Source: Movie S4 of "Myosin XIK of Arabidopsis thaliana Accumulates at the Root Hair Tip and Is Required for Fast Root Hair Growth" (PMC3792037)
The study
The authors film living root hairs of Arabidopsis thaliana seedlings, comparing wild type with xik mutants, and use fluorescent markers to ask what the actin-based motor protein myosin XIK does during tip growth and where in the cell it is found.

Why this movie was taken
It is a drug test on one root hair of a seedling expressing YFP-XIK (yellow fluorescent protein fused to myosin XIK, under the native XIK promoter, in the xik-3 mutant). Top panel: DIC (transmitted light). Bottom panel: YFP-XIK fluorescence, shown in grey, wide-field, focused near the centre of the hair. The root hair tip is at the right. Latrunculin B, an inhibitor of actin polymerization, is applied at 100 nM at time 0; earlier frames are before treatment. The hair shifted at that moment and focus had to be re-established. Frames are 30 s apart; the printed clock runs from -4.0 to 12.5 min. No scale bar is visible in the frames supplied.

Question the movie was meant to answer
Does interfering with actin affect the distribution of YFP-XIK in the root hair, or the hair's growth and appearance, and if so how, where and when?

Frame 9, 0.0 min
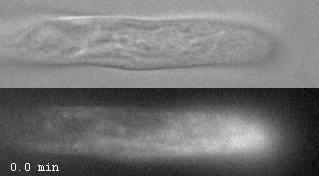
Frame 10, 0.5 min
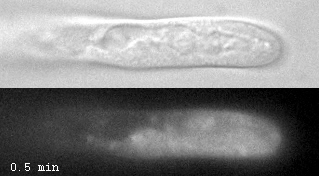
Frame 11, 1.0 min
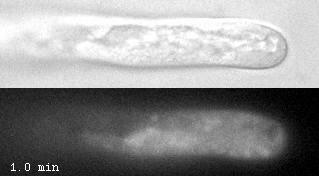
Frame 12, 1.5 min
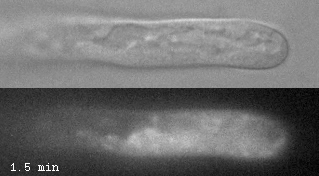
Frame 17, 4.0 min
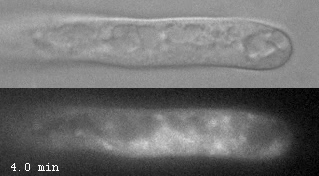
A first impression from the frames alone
The apical XIK pool flattens within 30 s yet stops at a sharp, pinned rear edge, then a pool behind the tip brightens. Frames: a tip-high gradient at 0.0 min becomes an almost even domain at 0.5 min with an abrupt rear limit. That limit hardly moves through 2.0 min, while the strongest signal builds up just in front of it. Established knowledge: freely diffusing protein should not normally stop at a sharp edge unless something bounds the cytoplasm. Inference: release may be less a diffusion of free motor than a rearward displacement of clear-zone cytoplasm, with XIK still on vesicles, by the last streaming or by vacuole lobes entering the dome, dammed against a vacuole. Apparent motor redistribution could then be cytoplasm redistribution.

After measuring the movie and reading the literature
Myosin cloud's sharp rear edge borders a vacuole-like body
In one root hair treated with an actin inhibitor, the myosin concentrated at the tip evened out over about two minutes, and the sharp rear limit of its glow followed the outline of a vacuole-like body that had stopped moving; equally sharp but moving edges occur in an untreated hair.

The decisive test, a cytosol, vesicle or tonoplast marker imaged with XIK during drug addition, does not exist in this material. Nor does a mock addition or a second LatB YFP-XIK movie. What follows is one treated hair.

A growing root hair keeps a plug of cytoplasm behind its dome, and myosin XIK is brightest there. The first reader saw this flatten within 30 s of latrunculin B, stop at a sharp fixed rear edge, and brighten ahead of it. Most of that is in the pixels. Front/mid falls from 1.26 at 0 min to 1.13 at 0.5 min and about 0.84 at 2.5 min, so flattening takes about two minutes. The 0 min frame is defocused at the tip. The edge stays at x 126-129 from 0.5 to 2.0 min, and the zone ahead of it rises from 15.5 to 20.3% of signal. The edge is steeper than any pre-drug edge in frame 10, but not by every measure in frame 11.

The edge has an ordinary look-alike. It follows a vacuole-like body in DIC: XIK is 1.40-1.49 times higher on its flank than inside in 4 of 4 frames (10-13), ranking 2-4 of 41 positions along the hair. The outline was hand-traced, already ranks 3 of 41 in pre-drug frame 8, and no longer fits by frames 15-17. In an untreated hair (Movie S6), the XIK domain has an edge as steep in 133 of 141 frames, or 64 of 141 after heavy blurring, and it stays put over 30 s in only 8 of 111 pairs. What is unusual after the drug is therefore mainly standstill, and DIC correlations do rise from 0.17-0.69 to 0.74-0.87. That streaming arrest is the cause is inference. A complete dam is not shown: signal behind the edge rises slowly, while focus there was also changing.

Cytoplasm displacement instead of motor release is possible but untested. For it, organelle texture fills the clear zone by 0.5 min and the profile inverts. Against it, XIK also falls in the dome strip beside the apical body, the paper separates XIK from soluble mCherry in untreated tips, and mitochondria kept their distribution under LatB in another study.

The source paper already reports rapid tip loss, vacuole approach and a 'dramatic reorganization of the tip cytoplasm' (n=8), and prints the 1.5 min frame in Fig 6B. XI-K's tip pool also recovers fast after bleaching. What is left is a description of the rear limit in one hair, and a caution to normalise tip signal to cytoplasm. Low interest.

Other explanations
R1. Rearward displacement of clear-zone cytoplasm with XIK still on vesicles (first reader): about 15% as main cause, about 35-40% as a material contributor. Needed test (cytosol and vesicle ratio during LatB) cannot be run. For: DIC dome/mid texture 0.40-0.70 before, 0.97 at 0.5 and 1.30 at 1.0 min, in step with XIK loss (the 0.5 min DIC frame has different contrast); the profile inverts (0.84), which plain diffusion in an unchanging volume would not do (inference); an apical round body follows. Against: in the dome strip beside that body XIK/mid still falls, 1.12 to 0.59, though body above or below focus may explain it; no rearward front was resolved at 30 s; the paper finds XIK differs from soluble mCherry in untreated tips.
R2. Refocus or tilt alone: about 10%. For: frame 9 defocus; rear wall (x 40-80) blurrier in frames 10-13 (2.0-3.0 against 3.2-4.8), and rear signal recovers as focus returns. Against: front/mid keeps falling from 1.0 to 2.5 min with tip focus stable at 12-13.
R3. Bleaching or display scaling: under 5%. Ratios and fractions are insensitive to linear scaling; nonlinear processing cannot be excluded.
R4. Active or gel-like barrier: under 5%. The edge coincides with the DIC body and signal rises slowly behind it, though focus was changing.

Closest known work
Nearest: PMC3792037 (source, opened): same movie; reports tip loss, vacuole entry and cytoplasm reorganisation in n=8. What is left as new is only a description: where the rear limit lies, that it stands still from 0.5 to 2.0 min in one hair, and the local gain ahead of it.
PMC3432474 (opened): XI-K:YFP tip pool in growing root hairs recovers rapidly in FRAP and is 'constantly renewing'; about 96% of XI-K is microsomal in leaf extracts. Same: fast loss is expected once delivery stops, and vesicle-bound motor is plausible. Differs: no LatB test or rear edge in the passages read.
PMC2923527 (opened in part): 500 nM LatB, Arabidopsis root hairs; mitochondrial distribution did not obviously change. Same cell and drug, different reporter and dose; speaks against wholesale organelle displacement being general.
PMC8364238 (opened in part): LatB inhibits root hair tip growth; no acute myosin redistribution in the passages read.
PMC3953408: search hit only, not opened.

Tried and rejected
Raw grey-level comparison: rejected, display scaling changes. Fluorescence half-height as tip tracker: rejected after the drug; DIC wall used. 20-80% edge width: too noisy. S3 edge measure: steepest values came from late frames where hairs overlap. S5 as streaming control: DIC correlation behind the tip (x 180-280) rises from 0.35-0.66 to about 0.8, but in the shank it hardly changes early (0.68-0.83 before, 0.75-0.82 at 1.0-3.5 min), and its actin channel shows no clear early rise, so arrest is local in time and place there. Pixel size was not reliable enough for a diffusion coefficient. Nine searches found no paper on this edge; the search covers titles and abstracts only.

